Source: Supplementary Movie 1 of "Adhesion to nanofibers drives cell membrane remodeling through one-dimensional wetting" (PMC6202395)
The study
The authors infect cultured human endothelial cells (HUVEC) with the bacterium Neisseria meningitidis, which stays outside the host cell and carries type IV pili (long, thin, retractile fibers), and ask how contact with the bacteria affects the shape of the host plasma membrane.

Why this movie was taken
It is part of the basic description of early infection by individual bacteria. The HUVEC expresses GFP-F (farnesylated GFP), a membrane marker shown in inverted contrast, so darker grey means more signal. The bacteria express the near-infrared protein iRFP, shown in red. No drug treatment or mutant is mentioned for this movie. Live oblique illumination imaging at 37 °C, a single focal plane. Left: wide view with scale bar 10 µm. Right: apparently an enlarged view of part of the left panel (not stated; no scale bar). A black arrow is drawn on some frames. The printed clock runs from 00:00 to 06:40 min; 41 frames, so about 10 s apart if evenly spaced.

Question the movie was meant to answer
Does the host membrane signal change near individual bacteria, and if so where, when and how does it behave over time?

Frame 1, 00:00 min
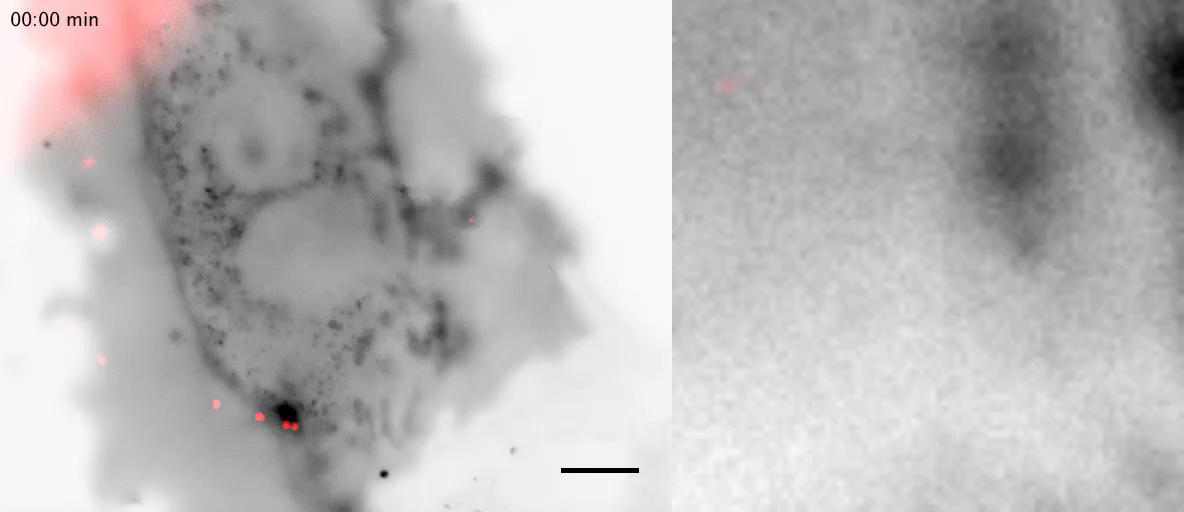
The endothelial cell normally forms the inner lining of a blood vessel, and its plasma membrane is a fluid sheet resting on a cortical actin network. GFP-F inserts into that sheet through its farnesyl lipid, so a local rise in signal means more membrane in the focal plane, whether from folds, protrusions or thicker cell regions, and not necessarily new membrane. Meningococci stay outside and attach through type IV pili. From other work, the pili bind host receptors such as CD147 (PMC5461506), and infected endothelium forms membrane protrusions around bacterial colonies, which help them resist blood flow (PMC2642725). The experiment asks whether individual bacteria are enough to remodel the membrane, and how fast.

At the start, the cell is spread, with thin, evenly labelled margins and GFP-F-positive puncta, probably endosomal or Golgi-derived, crowded around two pale, rounded areas that are probably nuclei. Several iRFP-positive bacteria, single or paired, already lie over or beside it, and a blurred bacterial mass sits at one edge, probably an out-of-focus aggregate. One pair touches an intense GFP-F patch, but without earlier frames we cannot tell response from pre-existing structure. The enlarged region is a useful baseline: it holds only a trace of iRFP, and its membrane shows a broad thickness gradient and one soft, elongated GFP-F-rich patch near the nucleus, but no compact bright spots.

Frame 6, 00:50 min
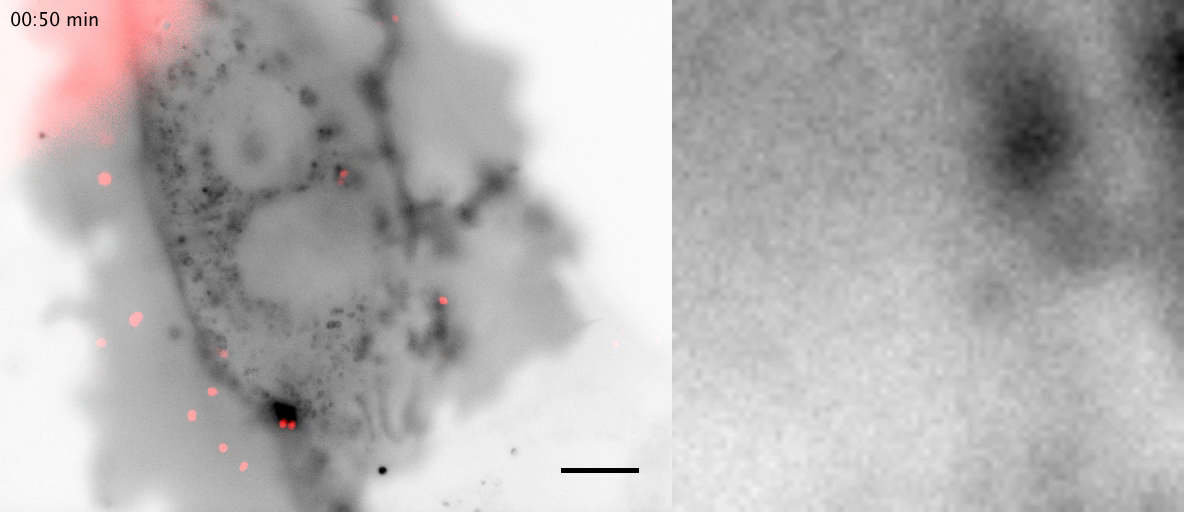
Most meningococci are still exploring the cell surface, while one pair stays anchored. Over these 50 seconds, iRFP-positive bacteria appear, shift and vanish between successive time points, probably drifting through the focal plane or held only by transient pilus contacts. The pair beside the intense GFP-F patch barely moves, which suggests firm adhesion. The patch persists next to it, but since it predates the recording, its origin remains unresolved.

In the enlarged region, bacteria passed briefly and left no lasting GFP-F enrichment where they had been, so mere passage does not evidently remodel the membrane within seconds. The soft GFP-F-rich patch there changes from elongated to more compact and shifts back and forth with no bacterium visible touching it. It is probably a mobile endosomal structure or membrane fold near the nucleus, so a bacterial response must be distinguished from this background by its compactness and its tight coupling to a bacterium.

At 00:40 a thin GFP-F-rich ridge rises at a distant cell margin with no bacterium beside it, probably a spontaneous ruffle, so the membrane also remodels on its own within ten seconds.

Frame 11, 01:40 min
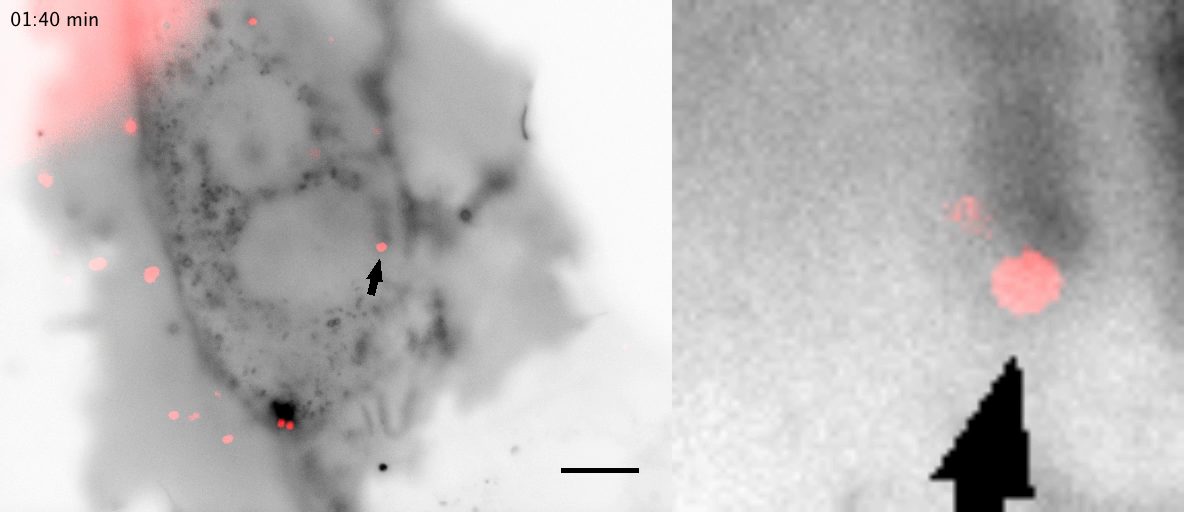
A meningococcus has now reached the enlarged region, at the edge of the larger presumed nucleus, giving the experiment a contact whose start can be dated. It was absent ten seconds earlier, so it probably arrived from the medium or from just outside the focal plane; whether its pili have engaged yet cannot be seen. A second, fainter iRFP signal lies about a bacterial diameter away, perhaps another bacterium still out of focus.

The host membrane shows no distinct new enrichment around the bacterium or directly beneath it. The neighbouring soft GFP-F patch had already shifted toward this site and become more diffuse before the bacterium appeared, so their proximity is not evidence of a response.

Elsewhere, the anchored pair keeps its intense patch, while other bacteria still come and go. Another thin, curved GFP-F-rich ridge forms at a distant cell margin without a visible bacterium, again showing that the membrane remodels on its own within tens of seconds.

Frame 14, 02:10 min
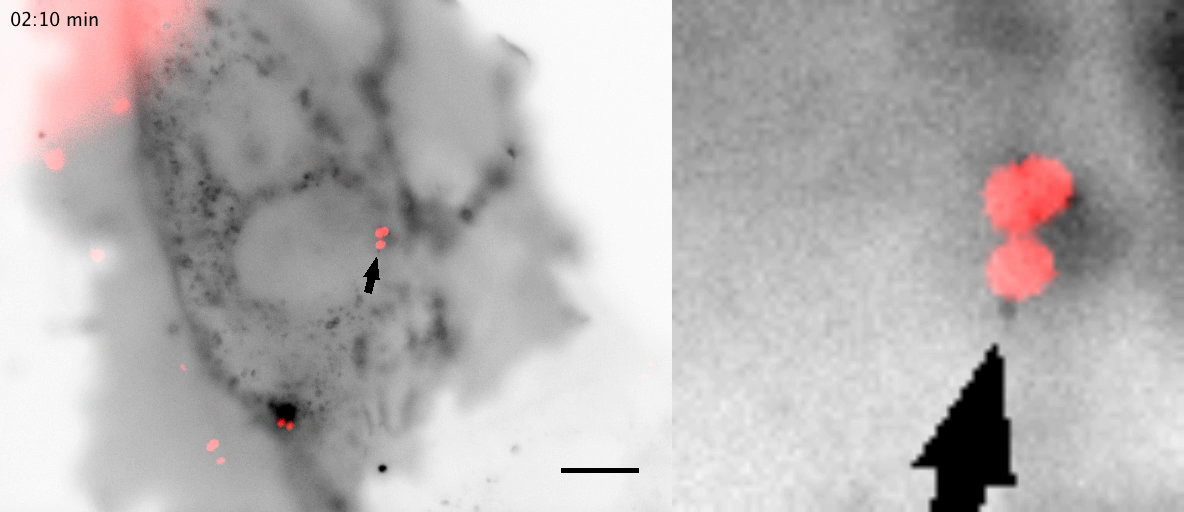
The small meningococcal group is now settling on the endothelial surface, and the membrane gives its first candidate response. A brighter, elongated iRFP body, probably a diplococcus and perhaps the faint neighbour come into focus, has joined the rounded bacterium by 01:50, and the two keep the same 1.5 µm spacing through 02:10. This suggests adhesion rather than passage, probably through type IV pili.

At 01:50 and 02:00 only the soft patch underlies them. At 02:10 several compact GFP-F spots appear at once where none was distinct ten seconds earlier: one abuts the outer side of the rounded bacterium, and others lie on the diplococcus's rim and just beneath it. Some 20 to 30 seconds after arrival, this could be membrane pulled up by retracting pili or spreading along pilus fibers. A passing endosome could look like any one of these spots, though their simultaneous appearance on the outlines of two bacteria makes that less likely. The broader GFP-F patch alongside predates contact, so its shift and darkening are weaker evidence. The older anchored pair and its patch show no obvious change.

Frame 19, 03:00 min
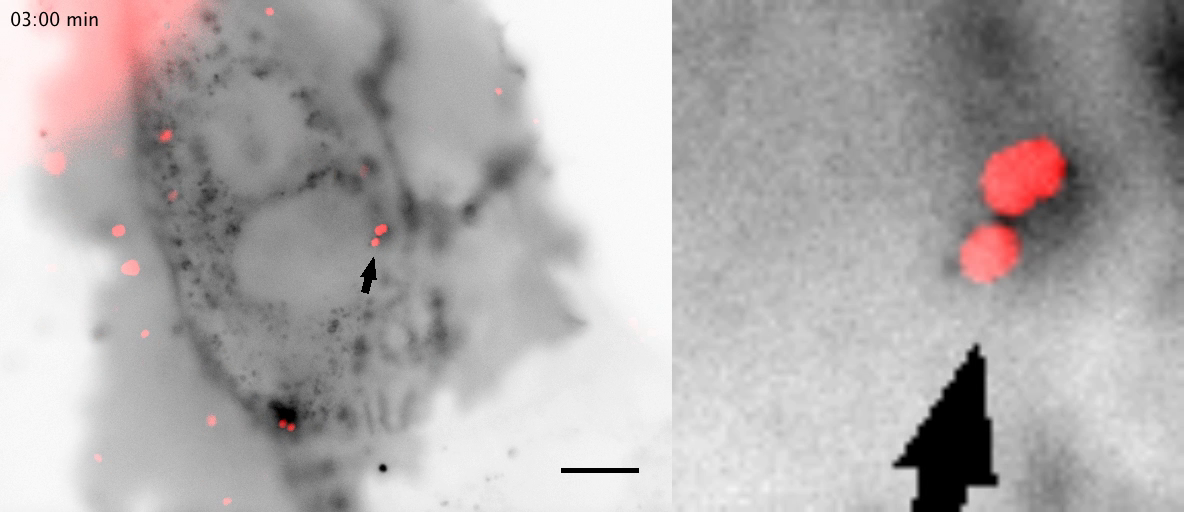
The endothelial membrane now shows short-lived, recurring GFP-F enrichments around the adherent meningococci. The spots of 02:10 are gone or blurred by 02:20, but at 02:30 an intense, narrow deposit lines the diplococcus's end away from the rounded bacterium. By 02:40, as the rounded bacterium sits about 0.4 µm farther from the diplococcus than at 02:10, intense signal fills the gap between them and spots edge the diplococcus. The gap focus largely fades by 02:50, when two faint spots lie on the rounded bacterium's outer rim. At 03:00 compact foci mark the gap and the diplococcus's end again, and one outer spot remains.

The bacteria pivot and shift slightly but stay together, as expected of cells tethered by flexible, retractile pili. Probably membrane is being drawn along pilus fibers or pulled up between the bacteria, then relaxing or leaving the focal plane. Pili are not visible, and the soft patch, which now lies partly beneath the diplococcus, could add to the broad signal but not readily to the compact spots. The older anchored pair retains its patch, while other bacteria still come and go.

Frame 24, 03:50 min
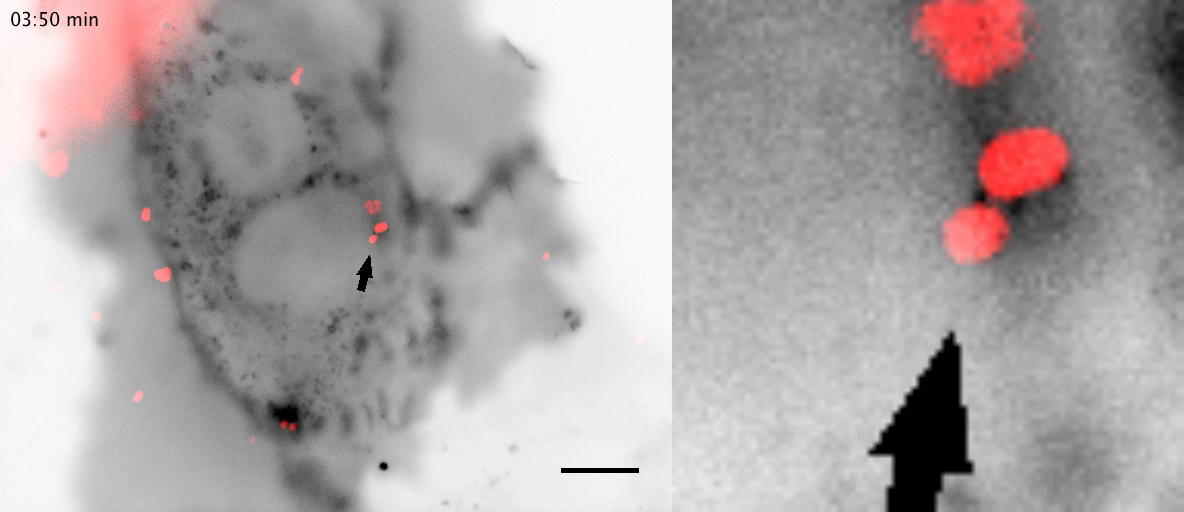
The endothelial membrane now responds at several places around the same adherent meningococci, with different dynamics. Between the rounded bacterium and the diplococcus, GFP-F enrichment keeps returning to the same narrow gap: it is intense at 03:20 and 03:30, nearly lost at 03:40 and a compact focus again at 03:50, so this site is maintained or repeatedly renewed while the bacteria pivot. At 03:30 the membrane forms two more strong spots on opposite ends of the diplococcus and another on the rounded bacterium's side facing the soft patch. The spot at the diplococcus's far end persists through 03:50; the opposite one is largely lost by 03:40. On the rounded bacterium's outer side, the spot is lost by 03:10, returns at 03:30, lies about 0.4 µm clear of the body as a short streak at 03:40 and is gone at 03:50.

This repeated coupling to the bacteria makes passing endosomes less likely. Membrane probably wraps adhesive pilus fibers, outward along free ones and between bacteria where they are denser, then retreats or leaves focus as they move; the pili themselves remain unseen.

A new iRFP-positive body, perhaps several bacteria, arrives nearby only at 03:50. Thin ruffles at distant margins, without visible bacteria, still show independent membrane activity.

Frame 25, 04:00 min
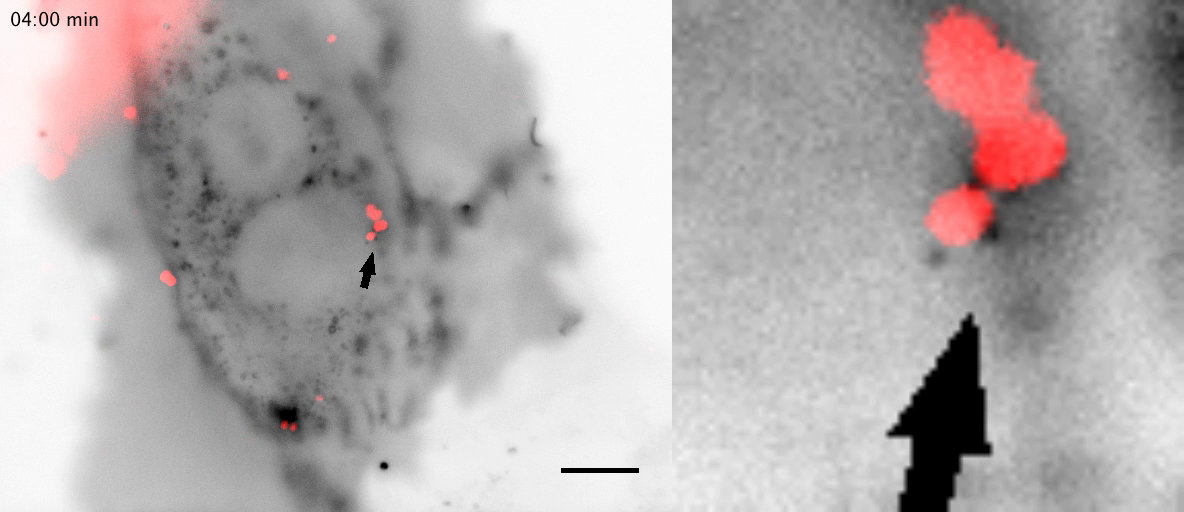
The endothelial membrane now carries three discrete enrichments on the rounded meningococcus itself, while the focus at the diplococcus's far end also persists. The gap focus continues from 03:50 to 04:00. A second intense GFP-F spot abuts the rounded bacterium on the side facing the soft patch, where a focus had already appeared at 03:30 and 03:40, so this is probably a recurring site. A third, fainter spot lies about 0.4 µm off the outer side, but farther around the bacterium than the one at 03:40, so either a different protrusion has formed or the same one has swung.

This fits membrane deforming at several pilus contacts, with the outer spot perhaps the tip of a thin protrusion whose base is out of focus, though a small endosome remains possible. The rounded bacterium shifts by about 0.5 µm, a third of its diameter, while its gap focus stays with it, which supports physical coupling.

The newly arrived bacteria now touch or overlap the diplococcus in projection. While they do, changes near the diplococcus cannot be credited to the original group alone.

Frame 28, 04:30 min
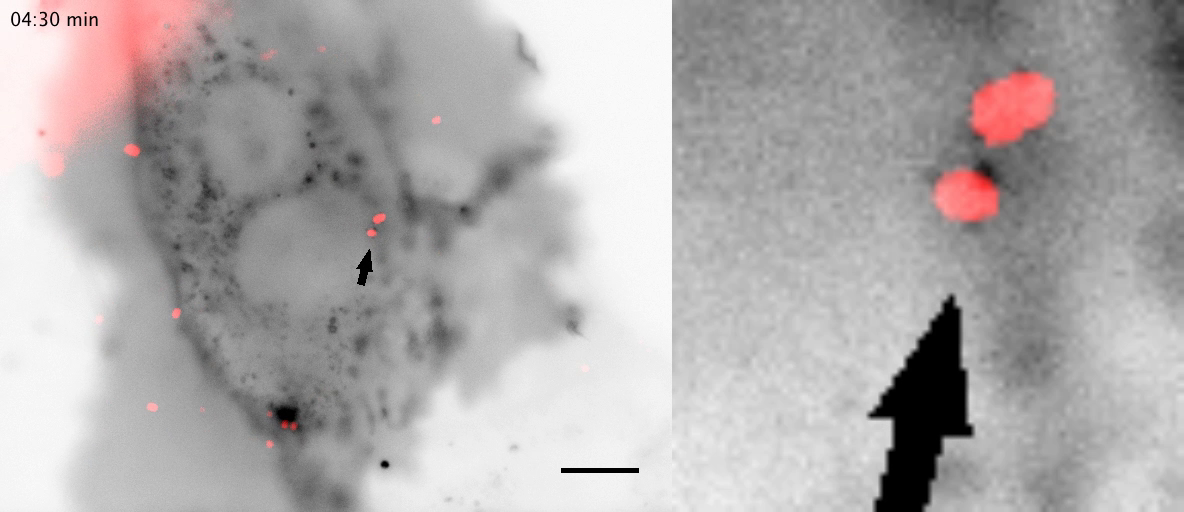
The endothelial membrane now keeps its strongest enrichment on the rounded meningococcus, even as the diplococcus separates from it, by up to about 0.5 µm at 04:20. At 04:10 intense GFP-F bridges the opening gap and lines the diplococcus's facing flank. By 04:20 the diplococcus has largely lost its border, while a compact focus remains on the rounded bacterium's facing side and is still there at 04:30. The membrane in the gap therefore does not need two bacteria pressed together; here it probably adheres to the rounded bacterium or its pili.

The spot on its patch-facing side lasts through 04:20 and is lost by 04:30; the outer spot is gone at 04:10, with only a faint trace elsewhere on that side at 04:20 and 04:30. Individual deformations thus turn over within tens of seconds while the bacterium stays attached, perhaps as pili detach, retract or leave focus.

The newcomers move off by 04:10 and are gone by 04:20, so their contact was transient.

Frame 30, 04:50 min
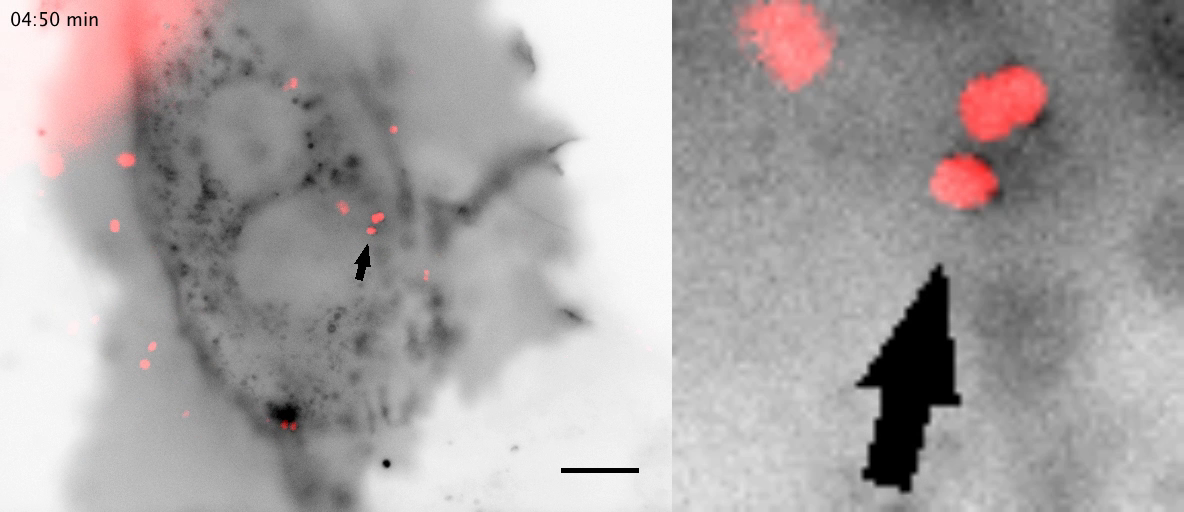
The endothelial membrane rings much of the rounded meningococcus with small foci at 04:40 and rearranges them within ten seconds, while the bacterium stays attached. At 04:40 an arc ending in a strong spot appears around toward the bacterium's outer side, with a fainter spot beside it. The compact GFP-F focus facing the diplococcus weakens but persists, partly under the bacterium, and others sit on the side toward the soft patch. By 04:50 the outer spots are gone, and two foci remain, on the diplococcus-facing and patch-facing rims. The diplococcus, now slightly closer, also carries spots, at its far end from 04:30 to 04:50 and on its flank at 04:50.

The membrane therefore does not simply switch from one side to the other; several deposits coexist and each comes and goes. The bacterium shifts only 0.1 to 0.2 µm per interval, so movement of the cell body does not readily explain the change. Probably different pilus contacts engage membrane in turn, or a flexible, membrane-coated fiber swings or leaves focus; 10-second sampling cannot separate these.

A blurred newcomer enters nearby at 04:50 without touching the group. The anchored pair keeps its patch. A distant margin extends a thin, tapered ridge with no visible bacterium at its tip, again showing independent membrane activity.

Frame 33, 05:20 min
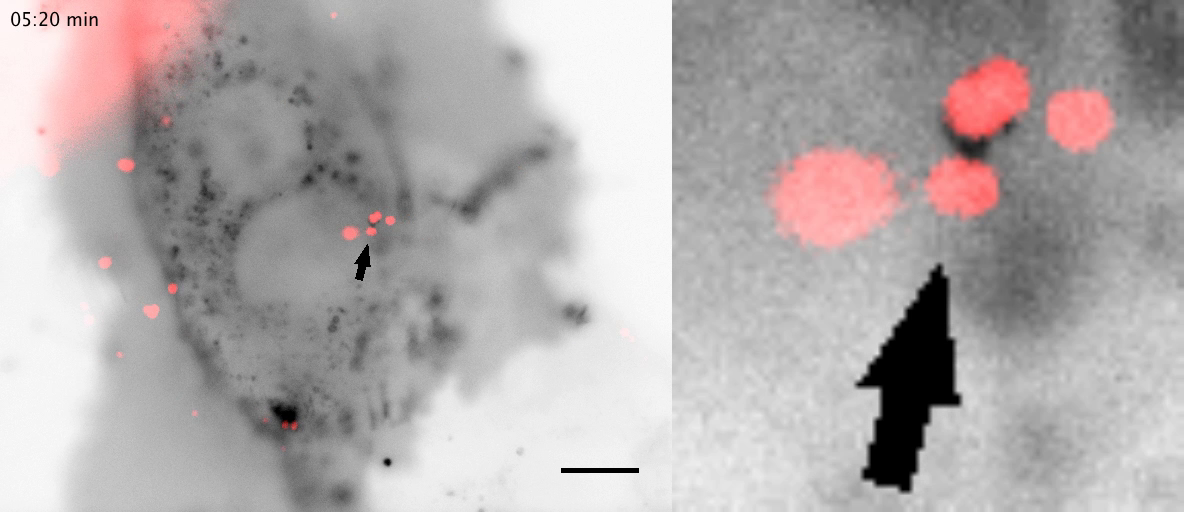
The endothelial membrane strengthens its enrichment between the two adherent meningococci and now wraps more of the diplococcus. At 05:00 a compact GFP-F focus fills the gap, with further foci on the rounded bacterium's patch-facing side and around the diplococcus's rim, strongest on its far edge. The gap focus persists at 05:10, and by 05:20 it is intense, spanning the gap and curving along the diplococcus's flank as a crescent, while the rounded bacterium's other edges are nearly bare. Having stayed on the rounded bacterium at 04:20 and 04:30, the gap membrane now follows the diplococcus, so either partner can hold it, probably wherever pili are most engaged.

Newcomers provide a rough comparison. One large, blurred body beside the rounded bacterium and a second, about as sharp as that bacterium, near the diplococcus show no GFP-F enrichment beside or beneath them at 05:20. The blurred one may lie above the membrane; the sharp one may simply have just arrived. Proximity alone evidently does not produce the signal immediately.

The anchored pair keeps its patch, whereas the distant ridge loses its tapered tip, so that independent protrusion is retracting or leaving focus.

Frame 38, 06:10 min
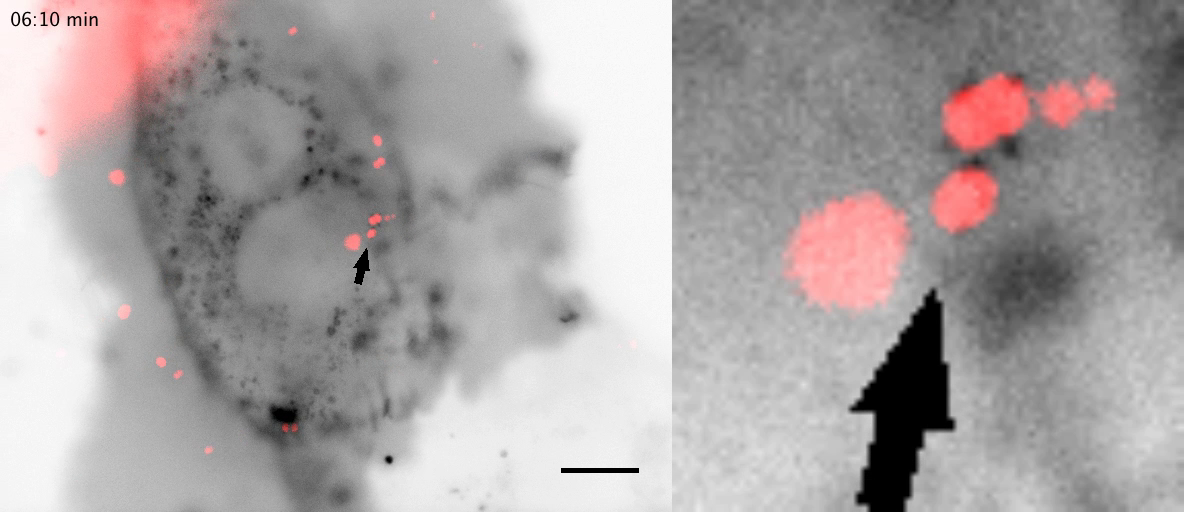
The endothelial membrane now moves its main enrichment from the gap to the diplococcus's flank, then spreads into several small deposits. By 05:30 GFP-F marks both the gap and a separate flank spot on the side toward the nearby newcomer, with a weaker spot at the diplococcus's far end. The gap signal shrinks and fades as the two adherent meningococci draw slightly closer, and is almost gone at 06:00, beneath the bacteria as well as between them, so the loss is not just concealment by the closing gap. The flank spot is then strong. At 06:10 the bacteria separate slightly, a focus reappears against the rounded one, and smaller deposits dot the diplococcus's rim. The flank spot, which weakens and recovers over 40 seconds, looks like a separately maintained site, probably another pilus contact.

The two newcomers remain for 50 seconds without clear enrichment of their own, so recent arrival explains this less well. The blurred one, which jumps more than a micrometre and back, probably lies above the membrane or is loosely tethered; the sharper one is near focus, so it more likely lacks firm contact.

The anchored pair keeps its patch, while the distant margin briefly raises a thin, curved fold without a bacterium.

